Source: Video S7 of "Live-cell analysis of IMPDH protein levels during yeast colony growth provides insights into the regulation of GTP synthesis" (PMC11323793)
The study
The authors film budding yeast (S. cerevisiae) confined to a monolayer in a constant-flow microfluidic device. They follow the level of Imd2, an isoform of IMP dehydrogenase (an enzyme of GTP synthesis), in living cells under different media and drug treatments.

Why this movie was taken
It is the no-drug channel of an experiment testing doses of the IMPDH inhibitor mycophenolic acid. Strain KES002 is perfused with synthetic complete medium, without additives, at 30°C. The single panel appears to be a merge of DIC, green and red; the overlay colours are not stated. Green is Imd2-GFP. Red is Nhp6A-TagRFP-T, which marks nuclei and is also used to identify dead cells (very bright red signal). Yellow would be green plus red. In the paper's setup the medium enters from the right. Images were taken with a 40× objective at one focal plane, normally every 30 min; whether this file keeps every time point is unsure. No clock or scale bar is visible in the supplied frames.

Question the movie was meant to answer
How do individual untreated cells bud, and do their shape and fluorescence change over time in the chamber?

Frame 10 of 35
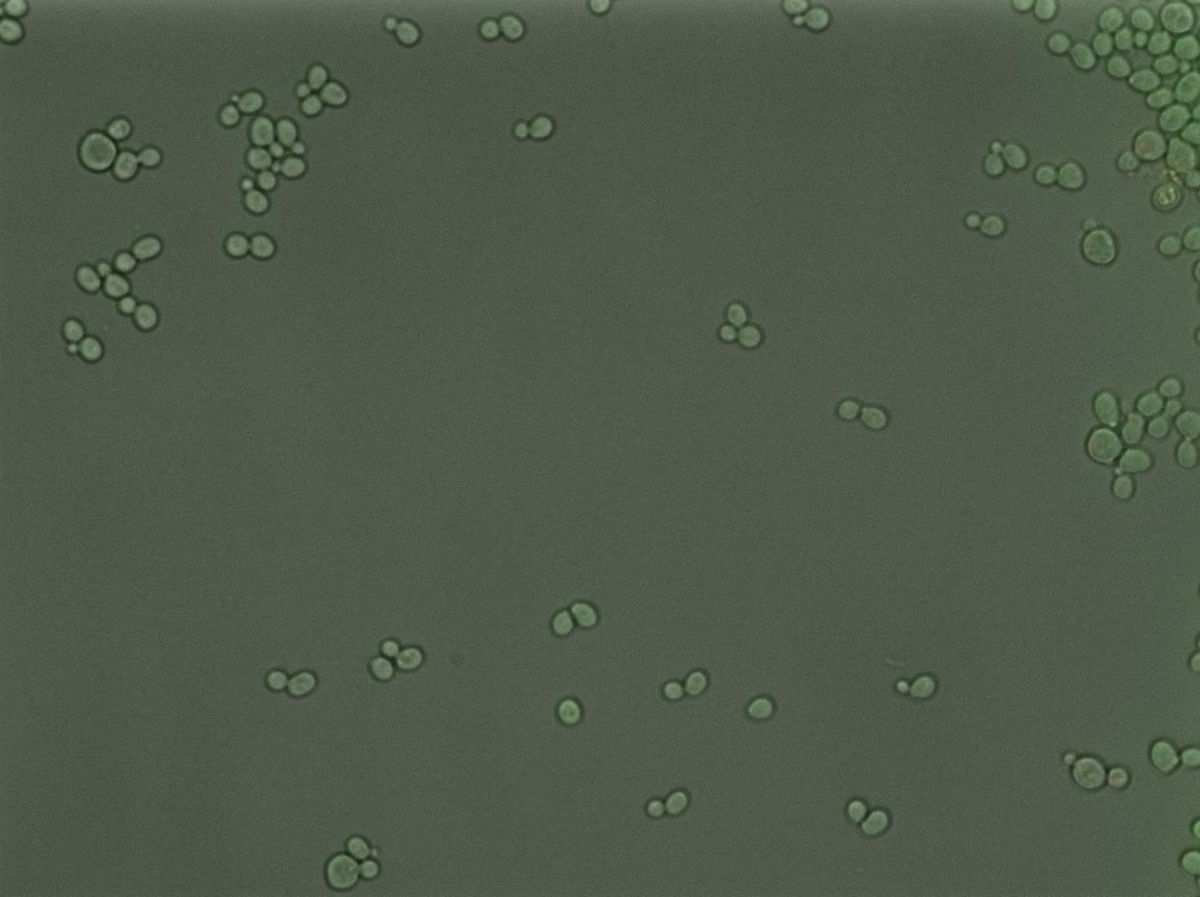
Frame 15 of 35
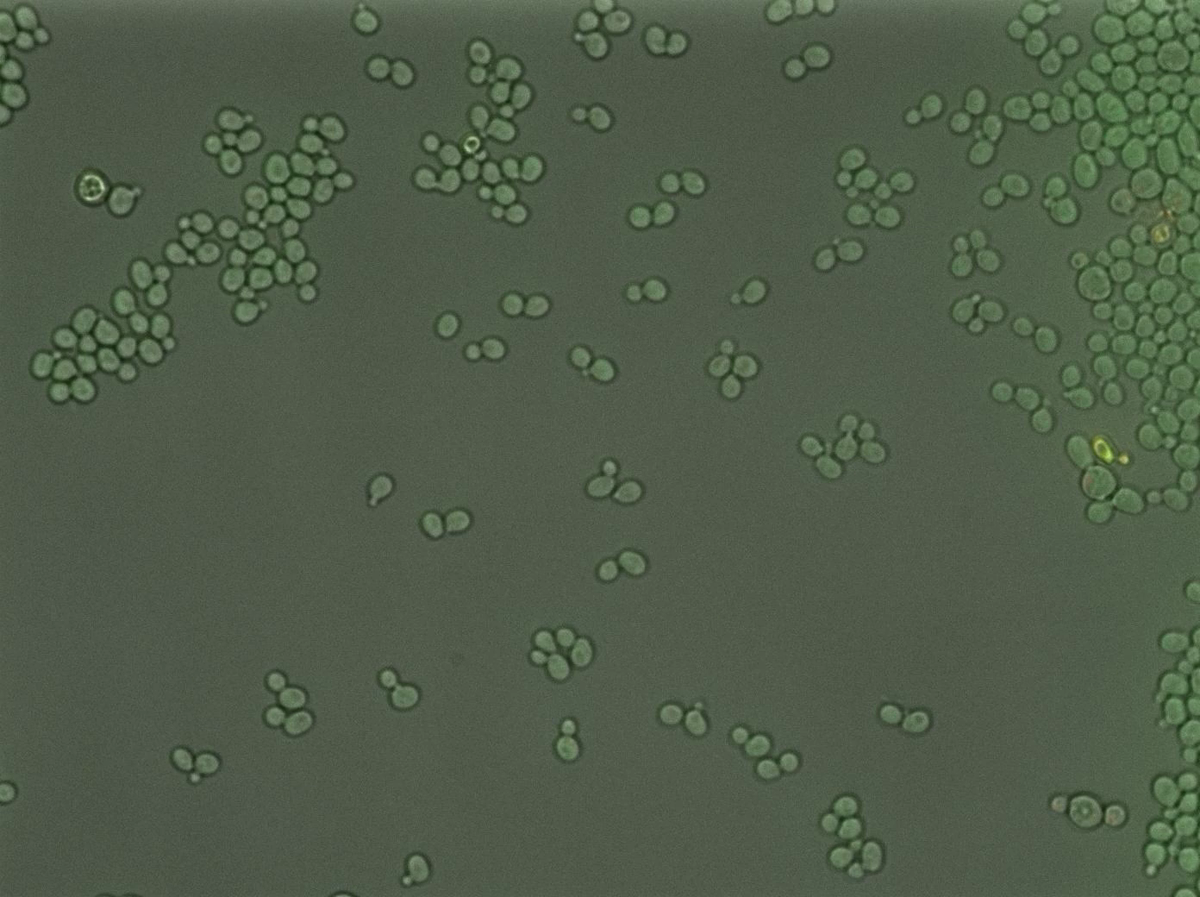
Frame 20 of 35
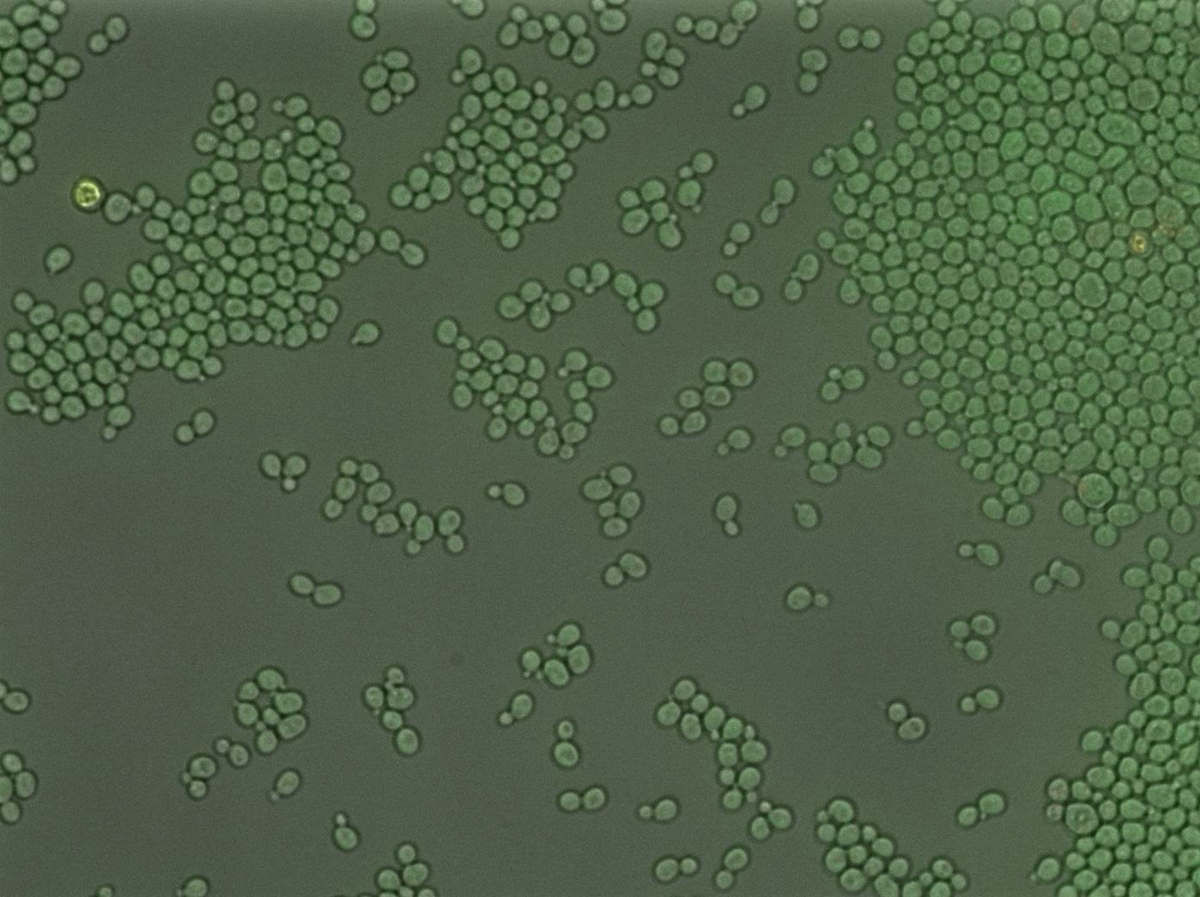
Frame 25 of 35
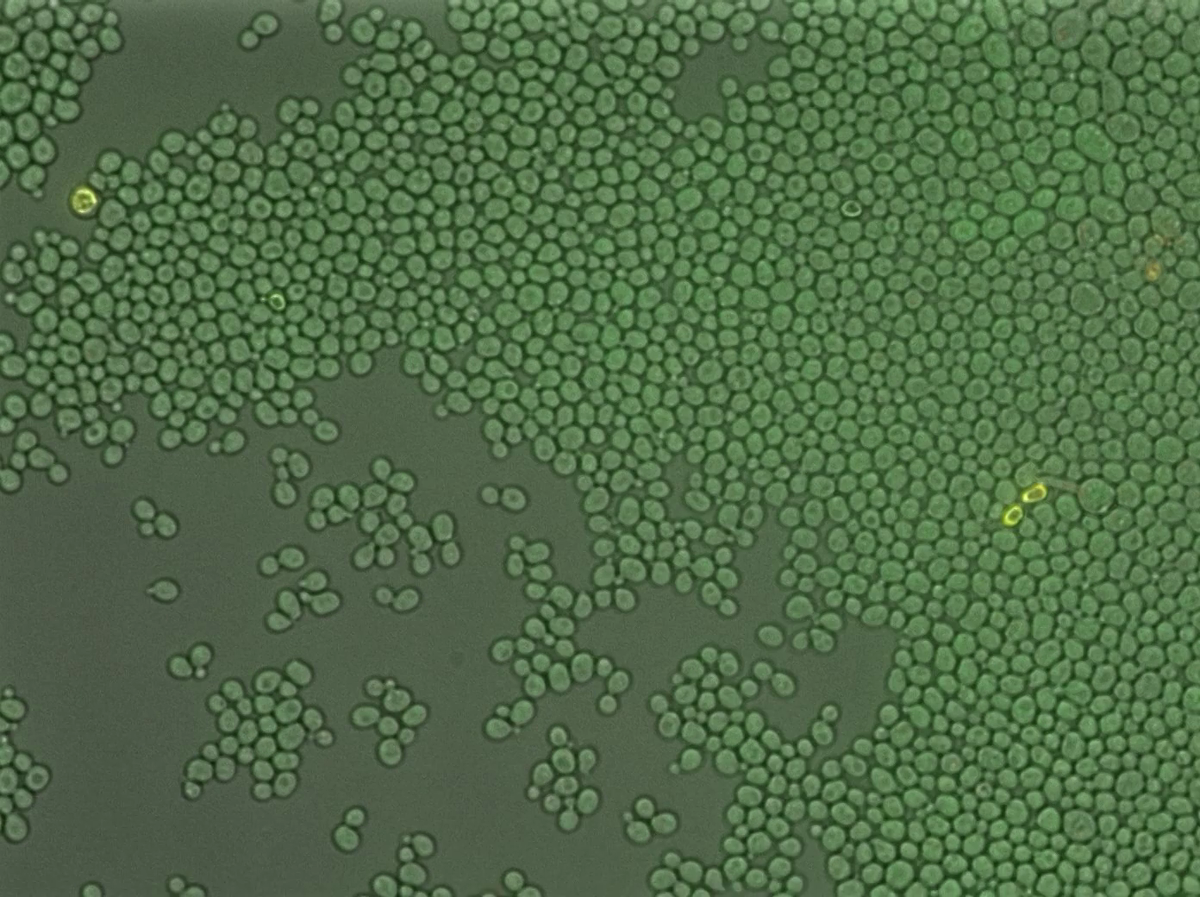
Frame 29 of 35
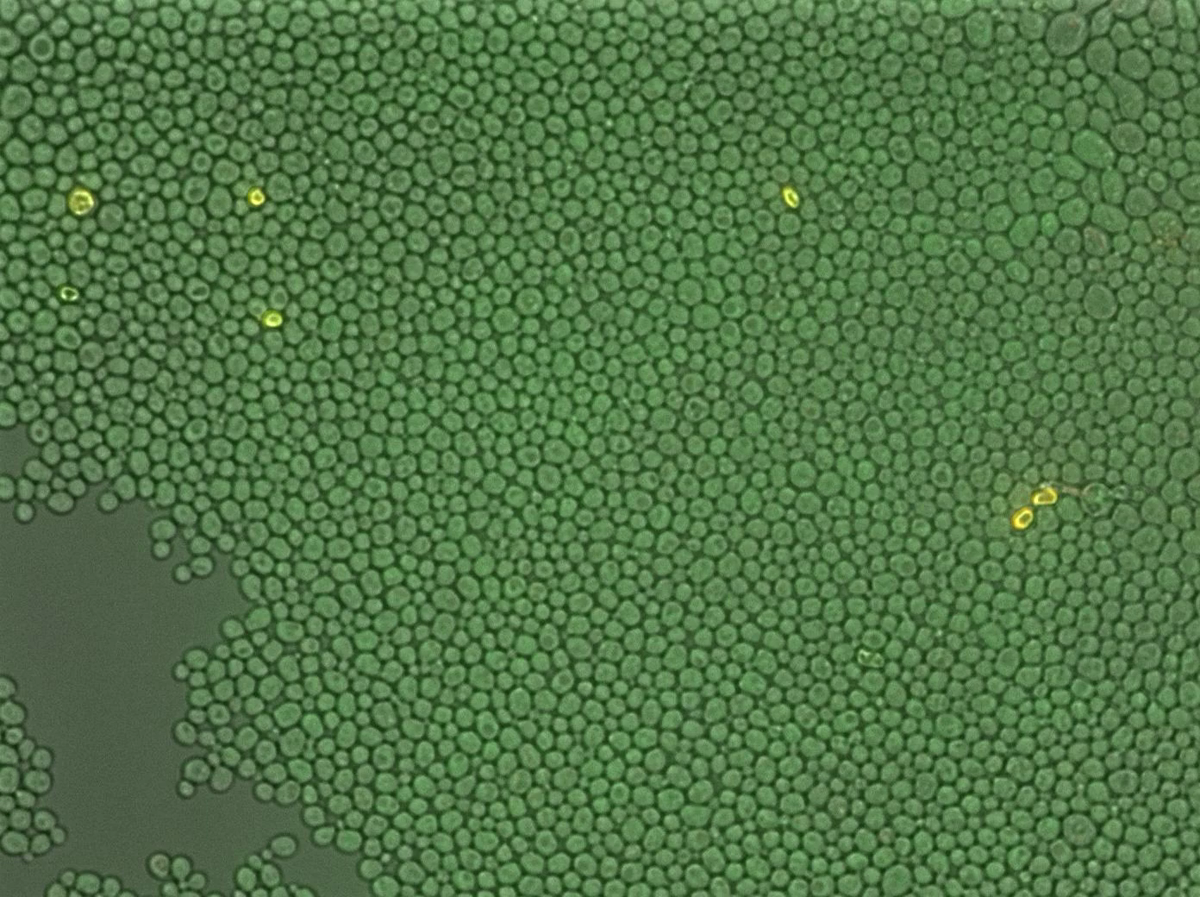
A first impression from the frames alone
Two successive paired deaths beside the same very large founder, with elongated cells next to it. Frames: by frame 15 a shrivelled cell and its bud-like partner are bright in both channels beside this founder, and they are gone at frame 16. At frame 21 two further adjacent cells become pale rings together and condense in the same place. Elongated cells touch the founder around frames 15 to 18. Death is otherwise rare and mostly single. Established knowledge: old yeast mothers enlarge, and some aging trajectories yield elongated daughters with poorer lifespan. Inference: the dying pairs may be late daughters of an old mother, or mother-bud pairs that share cytoplasm and so die together.

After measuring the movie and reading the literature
Old-looking yeast cell's elongated daughters die in pairs
Two of three daughters traced from one very large yeast cell died within hours, each together with a partner cell that was probably its own first bud; the authors already describe the dying elongated buds.

The tests that would settle the cause (bud-scar age of the founder, an aging-mode reporter, pedigrees of many founders) cannot be run on these files. What can be shown is one founder: 2 of its 3 traced daughters died, each with a partner. The main part is already in the source paper.

A very large cell sits near the middle of the inlet edge. It carries a growing bud at frame 1 (daughter D1), makes D2 at frame 6 and D3 at frame 11. D2 gains a small cell at its neck-side tip at frames 10-11; at frame 12 both are shrunken or bright. They brighten in step and are gone, presumably washed away, at frame 16. D3 grows long and a small cell appears at its base at frame 17. Both look normal at frame 20 and are pale rings at frame 21. D3 then yellows about one frame before its partner. They stay 30-32 pixels apart in seven frames up to frame 33 while turning, as joined cells would. The founder meanwhile makes only a thin protrusion, which persists while it is in view.

So the dying cells D2 and D3 are the founder's consecutive daughters (seen). That the partners are their own first buds is likely for pair 1 and less certain for pair 2 (inferred).

Why they die is untested. An old mother fits the large size, the 2.5-3.5 h between buds and the final stop. A review says that only daughters of very old mothers live shorter. Against this: D1 was alive when last followed, the founder is only just the largest cell at frame 1, D3 was within the normal shape range at frame 15, and a founder in S1 has long daughters that survive. A damaged lineage would look the same.

Joined deaths are not special to this founder: 3 of 10 other deaths in this movie carried a bud or were two-lobed, and joined cells died together in 2 of 5 other movies, S2 and S1. The full series repeated in 0 of 5.

The nearest paper is the source itself, which describes this very cell: several elongated buds that soon die, then a long protrusion and no more budding. Fig. 3 does not show it; Fig. S5, a 50 h image from this experiment, was not opened. What is left is that each daughter died with a partner: two pairs, 30-min sampling, a small addition and not a new finding.

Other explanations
1. Heritable damage in this lineage (genome rearrangement, mitochondrial DNA loss), not age: about 0.25. It also predicts sick successive daughters. D1's survival argues weakly against a long-standing lesion. Not separable here.
2. Local damage (pressure, medium, a toxic neighbour): about 0.1. Touching neighbours stayed healthy and pair 1 died with open space around it.
3. Chance clustering: about 0.1. A Fisher test gave p about 1e-4 (2 of 3 against 2 of 539) and 4e-4 (2 of 3 against 8 of 860), but the background deaths were rough values that I entered by hand, the cells are not independent and the case was picked because it was odd. It is not proof.
4. Pair 2's partner is a late bud of the founder, not D3's bud: about 0.25 (a separate question from 1-3). At frame 17 it lies between D3's base and the founder's new protrusion; its later fixed distance from D3 favours D3.
5. Imaging artefact: under 0.02. Outline, size and colour change and persist while neighbours do not.

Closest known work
PMC11323793 (source, opened): the nearest; same cell, movie, elongated dying buds and protrusion. Left over: only that each dying daughter has a partner that dies with it, and the timings.
PMC12687462 (opened, passages): review stating that only daughters of very old mothers inherit aging markers and have a reduced lifespan; the passages read do not mention paired death.
PMC3493551 (opened, passages): follows mothers through life in a microfluidic device and says mother and daughter size grow with age; the passages read do not describe daughters dying with buds.
PMC7598927 (abstract only): daughters of old mothers are born with more damage and live less long.

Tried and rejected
A colour threshold for dead cells missed early pale rings and small dead buds, so onsets were read by eye from crops. Segmentation is approximate, failed on the founder at frame 15 and broke down in crowded frames. The Fisher test is post hoc with hand-entered background counts and is not relied on. I first gave the rotation of pair 2 as about 120 degrees; since the two bodies could be swapped in the labels at frame 33, only at least 60 degrees is safe. Searches for paired mother-bud death or elongated daughters of old mothers gave no closer paper; a search for Nhp6A/HMGB1 necrosis in yeast did not find the paper the authors cite.

